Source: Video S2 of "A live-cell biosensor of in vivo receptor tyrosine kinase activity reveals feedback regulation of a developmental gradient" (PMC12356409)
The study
The authors build live biosensors (pYtags) of receptor tyrosine kinase activity in Drosophila and use one to follow the receptor Torso, which acts through Ras/ERK to pattern the two ends of the early syncytial embryo.

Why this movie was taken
To watch Torso when signalling below it is blocked. The embryo carries Torso::pYtag and maternal RNAi against ksr, a scaffold protein needed to pass the signal through Ras to ERK. Torso's tail carries ITAM sequences which, when phosphorylated, recruit fluorescent Clover-ZtSH2 from the cytoplasm to the membrane. Colour shows fluorescence intensity (scale 205 to 688, dark blue low, yellow-white high). Yolk granules can be autofluorescent. Single panel, one end of the embryo at right; probably the posterior, but this is not labelled. Probably a maximum projection of a confocal stack. Nuclear cycles 11 to 14; printed clock 00:00 to 01:09 (read as h:min), 24 frames, about 3 min apart. Scale bar 50 µm.

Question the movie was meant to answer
With ERK signalling blocked, where is the Torso biosensor signal, and does its strength or extent change over these nuclear cycles?

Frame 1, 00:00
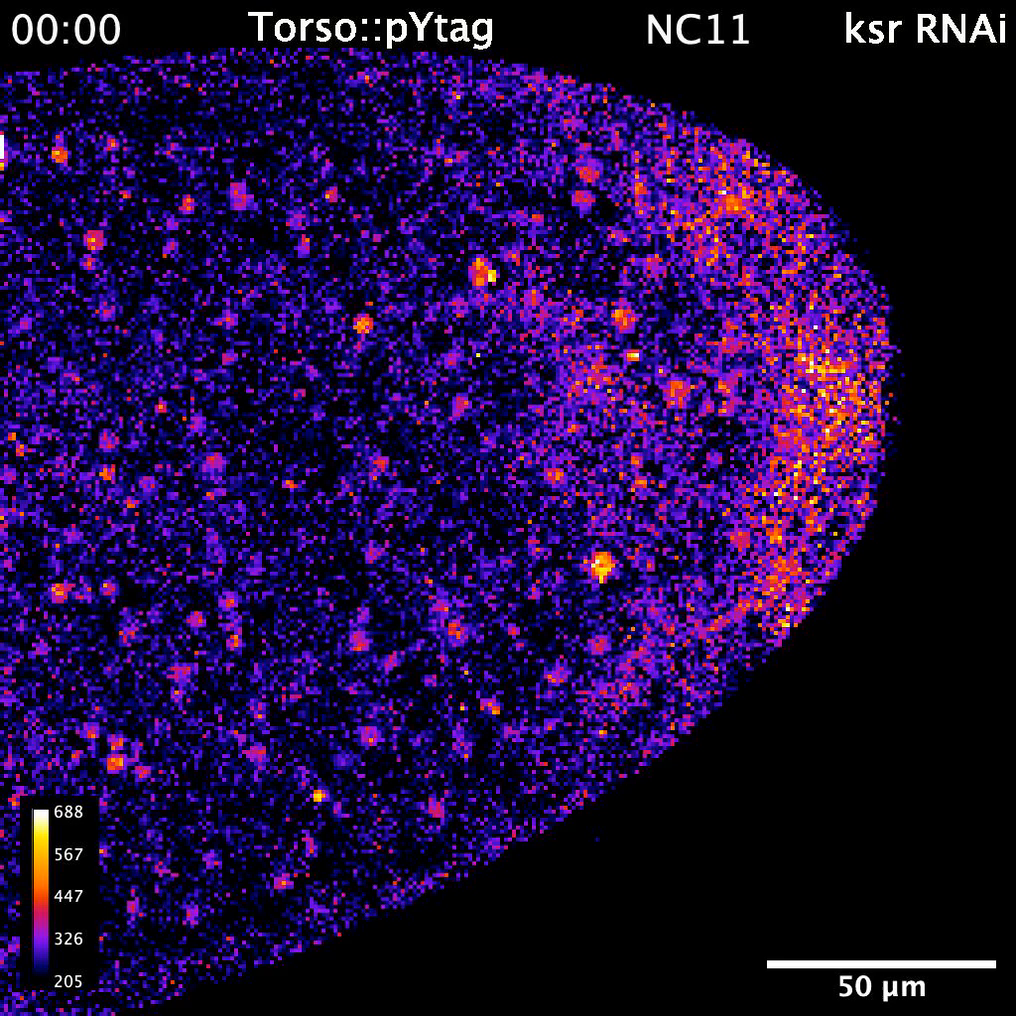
This is the syncytial Drosophila embryo, whose nuclei divide in shared cytoplasm beneath one continuous plasma membrane. From other work, Torso is spread over the whole membrane, but its ligand Trunk becomes active only near the poles, where Torso-like is present, and receptors there capture it before it spreads far. Bound Torso is phosphorylated and signals through Ras, Raf, MEK and ERK to relieve Capicua repression of the terminal genes *tailless* and *huckebein*. Here, phosphorylated ITAMs on Torso's tail recruit Clover-ZtSH2, so the biosensor reports the receptor itself, upstream of the KSR step. Knocking down ksr therefore asks whether ERK output feeds back on Torso activity.

At NC11, Torso already appears active at this pole despite the knockdown: Clover-ZtSH2 is concentrated in an uneven cap, strongest over roughly the last 30 µm and fading toward the trunk, with weaker patches farther in. The projected curve of the membrane could exaggerate the cap, but the flanks farther from the pole lack a comparable band, which favours local receptor activation. The compact spots scattered through the trunk are probably autofluorescent yolk rather than active Torso. The frame cannot show how completely ERK signalling is blocked.

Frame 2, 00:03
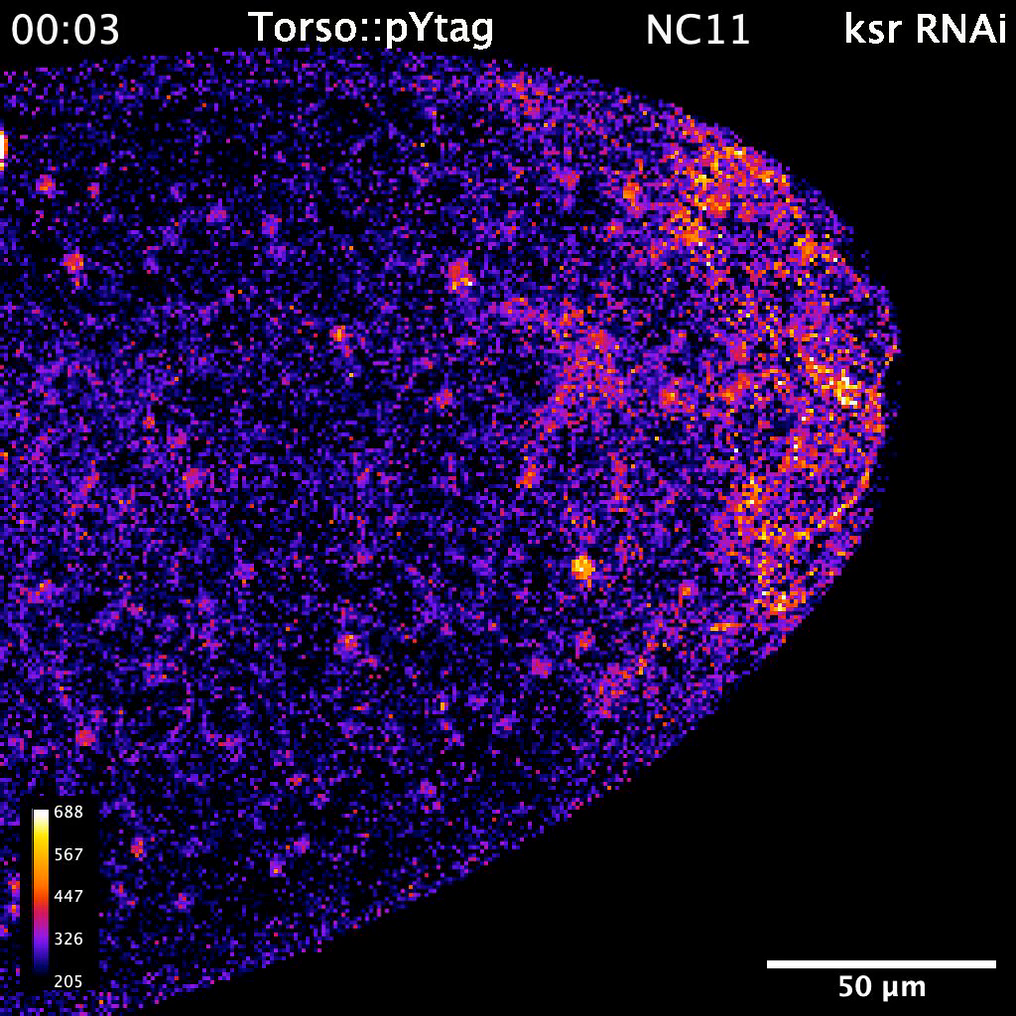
Torso stays active in the same terminal domain, but its active pool is now less evenly arranged over the membrane. Clover-ZtSH2, a diffuse cap at 00:00, has gathered into short strands and thin arcs near the pole, with a stronger patch on one shoulder. The cap has not clearly advanced toward the trunk. Since the receptor sits in the membrane, syncytial furrows dipping between nuclei probably stack receptor-bearing membrane into lines, producing this texture without more phosphorylation per receptor. Pole cells are an unlikely source even if this is the posterior, because Torso is degraded in the germ plasm region where they form [PMC13390627]. No membrane marker confirms the furrows.

Several compact trunk granules have shifted about 4–5 µm away from the pole, and many others have dimmed or disappeared, while the cap stayed put. That supports their being yolk, carried by cytoplasmic flow and partly leaving the imaged depth. The weaker patch about 60 µm from the pole persists, so it is not just momentary noise, but its origin remains unclear.

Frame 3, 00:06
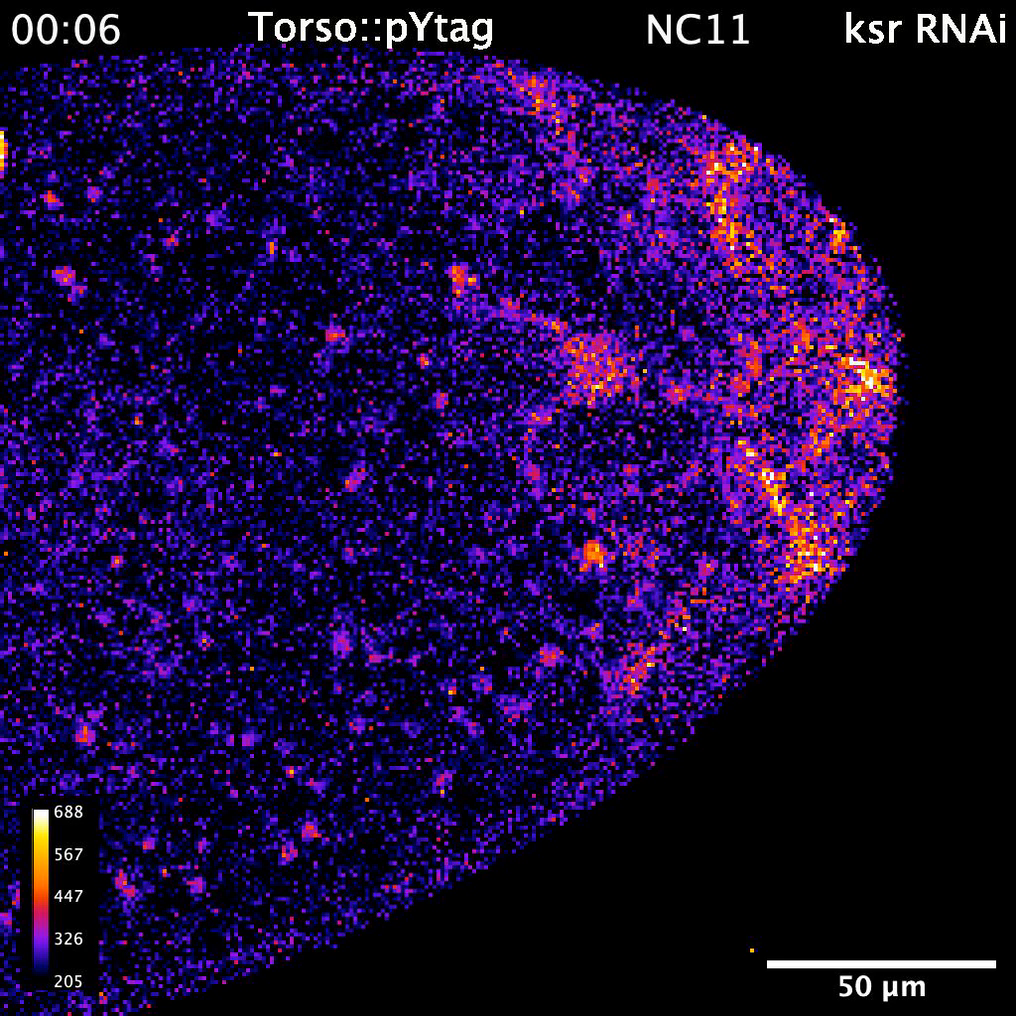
Torso remains active at this pole, and its active pool is being redistributed over the membrane rather than spreading toward the trunk. Clover-ZtSH2 has coarsened into a shoulder band, a spot at the tip and an oblique strand, with dimmer membrane between them. The terminal outline has also filled out by a few micrometres on one side, so the surface itself is probably being reshaped. The strands form incomplete loops about 20–25 µm across. From other work, nuclear densities imply a spacing of roughly 15–20 µm at the poles in NC11 [PMC5786337], so interrupted furrows around single nuclei are a likely source, although broader folds could contribute where loops are largest.

The patch about 60–65 µm inward is now compact with branching arms, and patches on both flanks are clearer. The arms fit furrows meeting at a junction and concentrating weakly active Torso, but signal that is not from the receptor is not excluded.

Granules on one flank moved about 2–4 µm toward the pole, while others barely moved or drifted away. Cytoplasmic flow is therefore uneven, perhaps driven by cortical contraction during the nuclear cycle.

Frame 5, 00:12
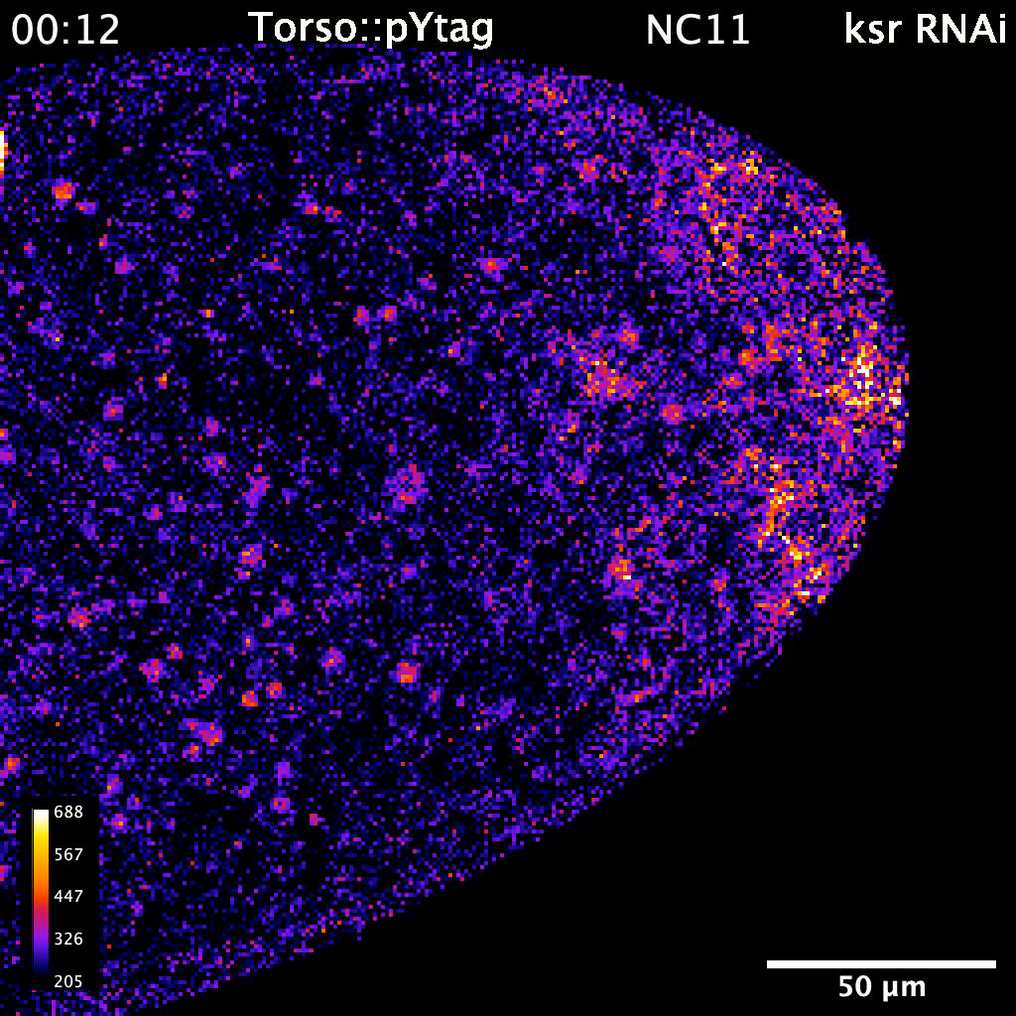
Torso stays active in the same terminal domain, while the furrows that gathered it are probably retracting. The shoulder band and oblique strand have loosened into a broken, grainier cap, and the arms extending from the inner patch have faded, along with the patches on both flanks. This began by 00:09 and went further by 00:12. From other work, syncytial furrows retract at anaphase [PMC5786337], which would return their membrane to the surface and spread its receptors without loss of phosphorylation; local dephosphorylation or a loss of focus would look similar. The active domain has not moved toward the trunk.

Cytoplasmic flow came as a burst: yolk-like granules barely shifted until 00:09, then most rearranged by 00:12, and more appeared in the trunk, probably carried into the imaged depth. Two recognisable granules moved about 5–7 µm, mainly toward the pole. From other work, nuclei also swing toward the poles just after anaphase begins [PMC8641897], so both changes suggest that the embryo is passing through mitosis, but no nuclear marker shows this.

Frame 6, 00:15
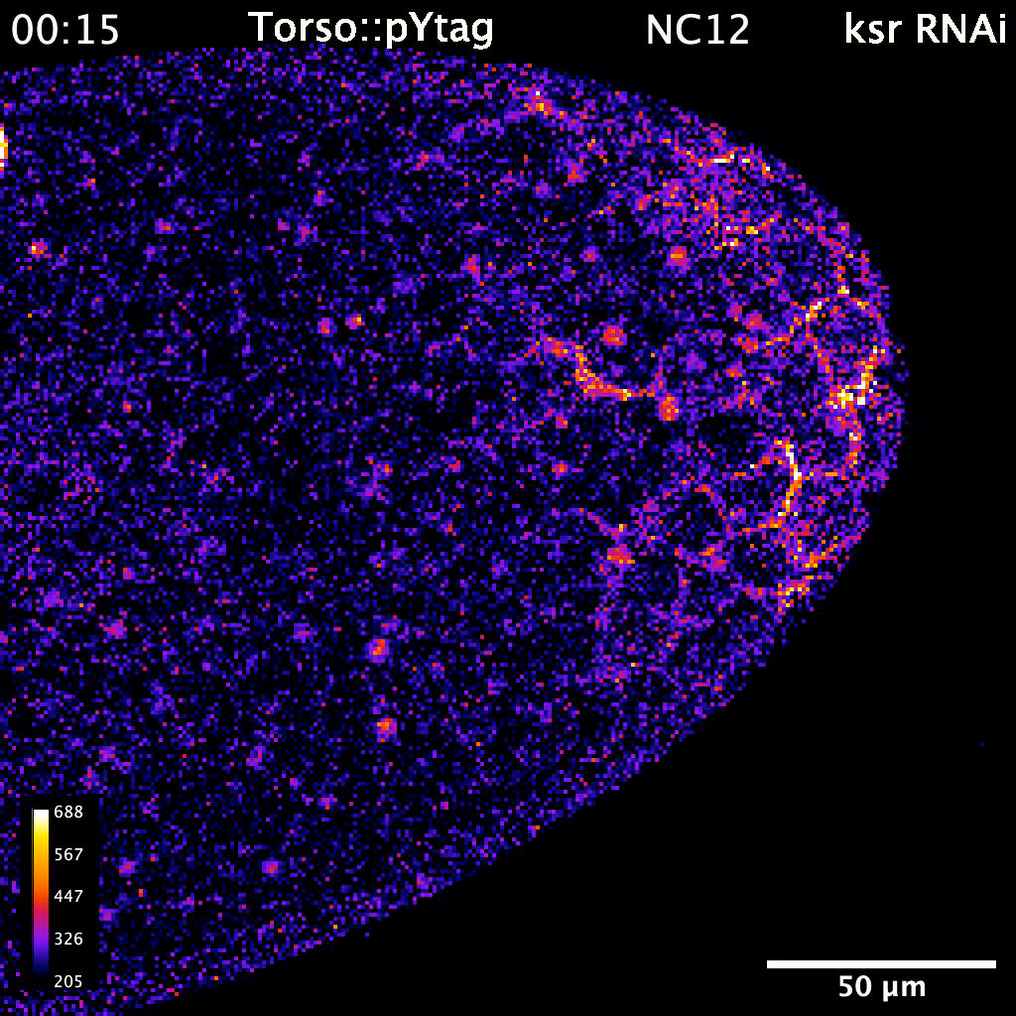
The embryo has entered NC12, so it has completed mitosis about the time of the last frame, and membrane carrying active Torso is again gathered into lines at the pole. Clover-ZtSH2, grainy at 00:12, now lies in thin arcs and partial loops mostly 15–20 µm across. From other work, nuclei should lie about 12–16 µm apart near the poles in NC12, so these are probably new furrows around single nuclei, incomplete where the signal is weak. Furrows form at the start of each cycle and retract at anaphase [PMC5786337], which explains gathering, loosening and regathering within 15 minutes. The brighter lines therefore need not mean more phosphorylation per receptor; signal between them has fallen, and the active domain has not advanced.

The patch about 60–65 µm inward has become a branched strand in the same place. Its return while granules rearranged argues against yolk and favours a furrow junction carrying weakly active Torso, though that activity is unproven.

A recognisable pair of trunk granules moved about 7 µm away from the pole, and many others vanished, probably carried below the imaged depth. The flow has thus reversed since 00:12, as in the return half of the nuclear swing.

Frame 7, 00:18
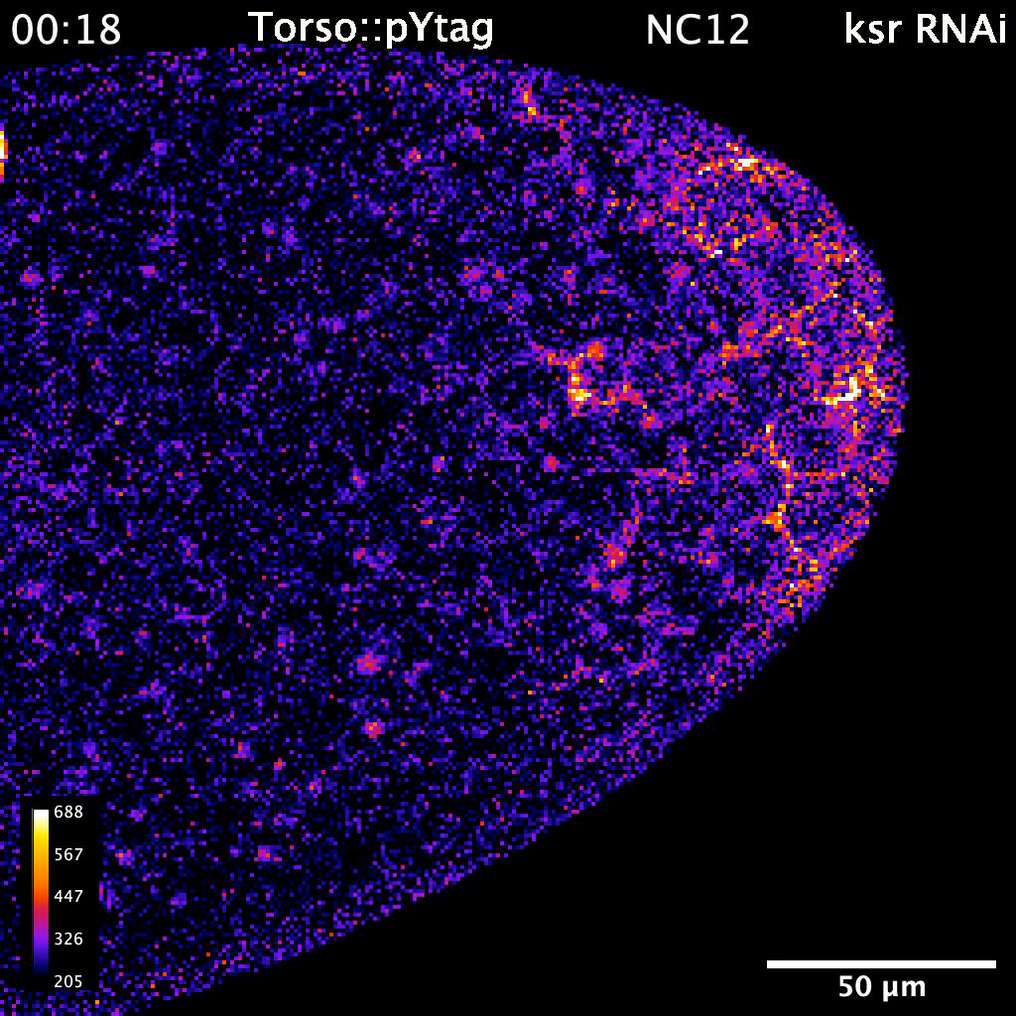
Torso's active pool now fills more of the terminal membrane between the furrow lines, giving a fuller cap within the same domain. The main arcs persist, although one has loosened. Clover-ZtSH2 is stronger between them while the trunk stays dim, which argues against a general rise in brightness. Furrow retraction would have taken signal from the arcs, and most have kept theirs, so the pole may have gained active receptor or receptor-bearing membrane early in NC12. Better focus on the curved surface could look the same, and one frame cannot show a lasting increase.

The inner strand stays in place, but its new side arm probably includes a yolk granule that drifted to meet it, so its branching is not all membrane. Other recognisable granules moved only about 2–4 µm, mostly away from the pole, and several dimmed. Cytoplasmic flow is probably slowing after the burst around mitosis.

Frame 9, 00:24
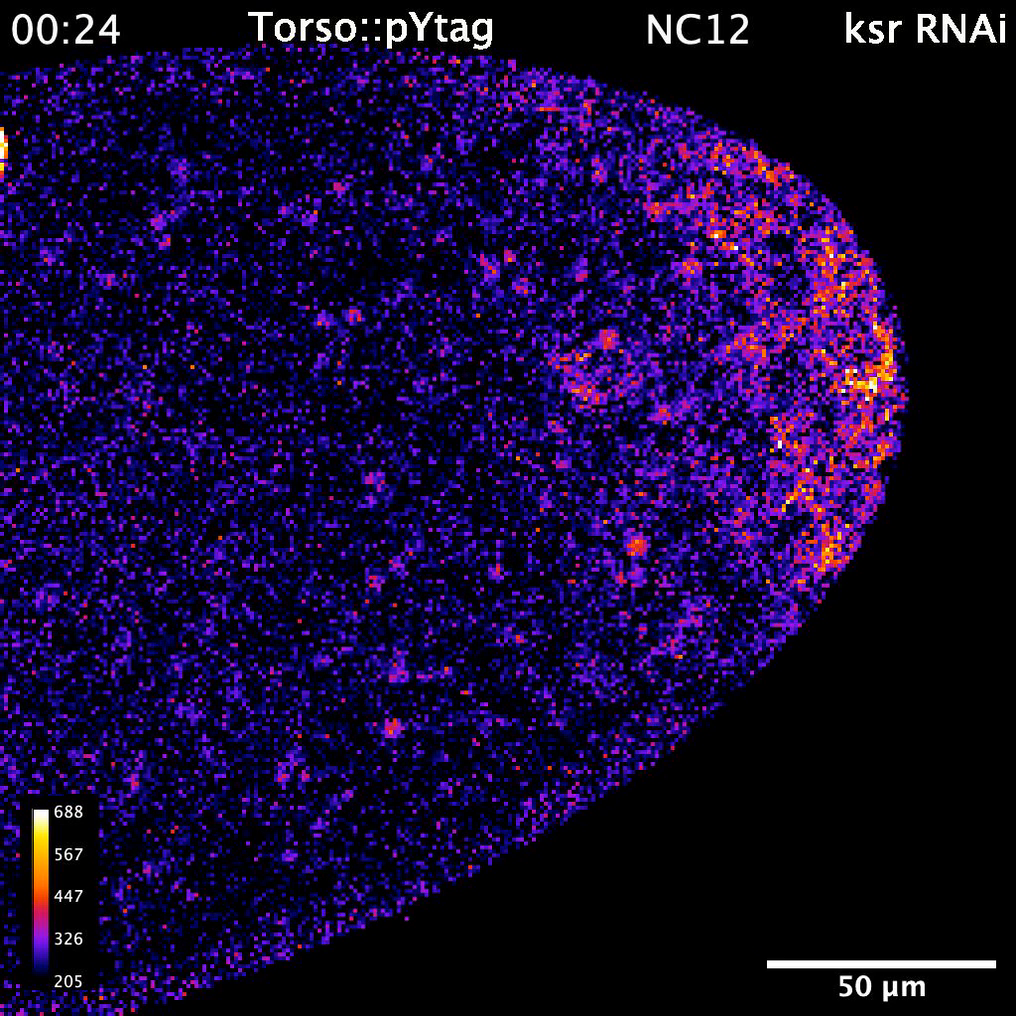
The NC12 furrows are probably retracting, spreading active Torso back over the terminal membrane within the same domain. The arcs had thinned in places by 00:21. By 00:24 most have broken into a grainy cap, with one strong patch left at the tip. The inner strand has dimmed and opened into a hazy patch about 20 µm wide, as expected if the membrane it gathered is released. NC11 also ended with its lines loosening, so this may repeat each cycle; from other work, furrow retraction coincides with anaphase in every syncytial cycle [PMC5786337].

The membrane at the tip has stayed filled since 00:18, so that gain was not momentary. However, signal beyond about 20 µm weakened by 00:24, and retracting furrows can explain part of the tip signal, so new receptor phosphorylation is not required.

The granule suspected of forming the inner strand's side arm has separated and stays compact while the strand fades, supporting its being yolk. It and other granules near the cap moved about 2–4 µm toward the pole, mostly after 00:21, so cytoplasmic flow now runs poleward, the direction nuclei also take just after anaphase begins [PMC8641897].

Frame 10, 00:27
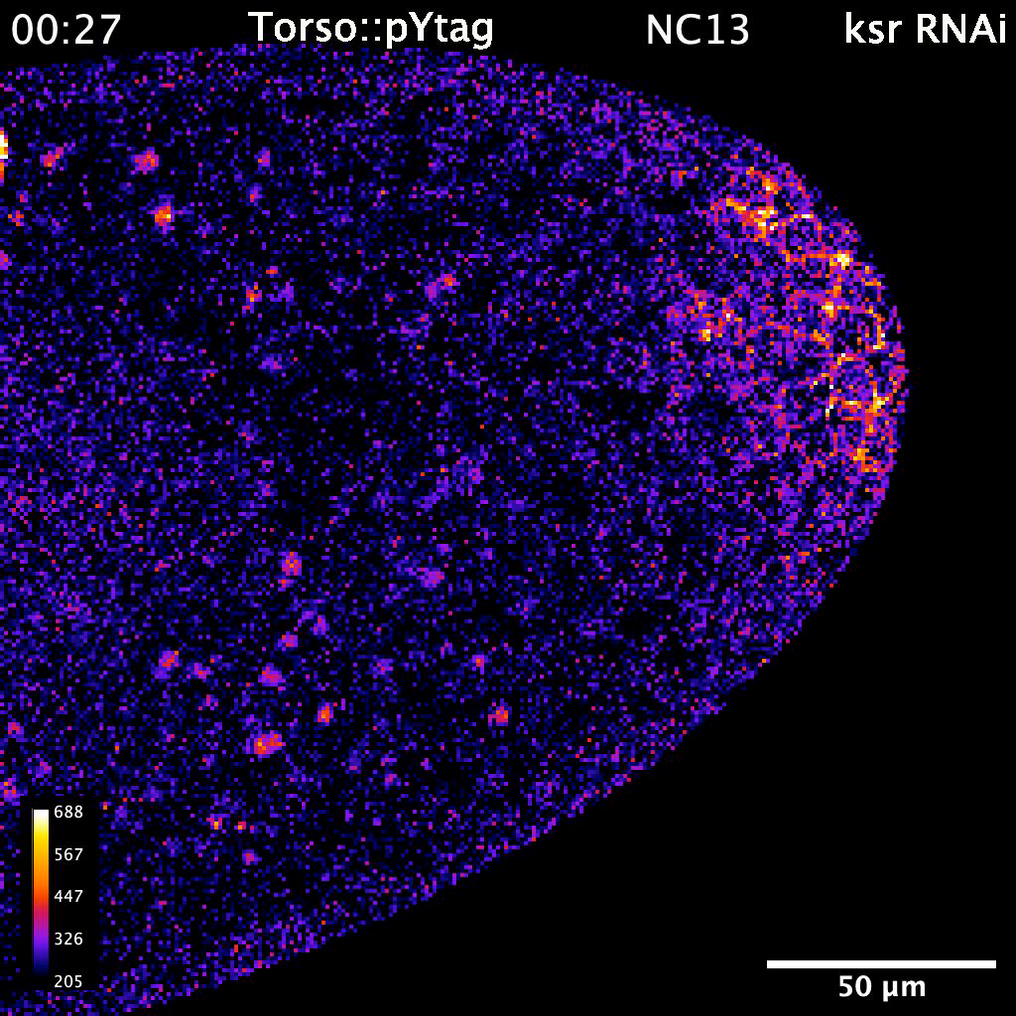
The embryo has entered NC13, so it has completed another mitosis, and the polar cortex has shifted toward the pole while new furrows gather membrane carrying active Torso into lines. The domain has drawn in: signal more than about 40 µm from the pole has fallen to well under half, and the hazy patch about 65 µm inward has gone, while a compact one now lies about 43–47 µm from the pole. From other work, the nuclear array moves poleward after anaphase begins [PMC8641897], and moving membrane would carry receptors with it. The patch probably travelled with that shift, although one patch could have faded as another formed.

Clover-ZtSH2 now forms thin arcs and partial loops about 10 µm across, finer than in NC12. That fits furrows around NC13 nuclei, which should lie about 9–11 µm apart near the poles, though no marker shows membrane or nuclei. The active domain has also become lopsided: one shoulder holds its signal while the opposite flank has dimmed, so the shift was probably partly sideways.

Trunk granules have rearranged too far to follow individually, which fits another flow burst around mitosis.

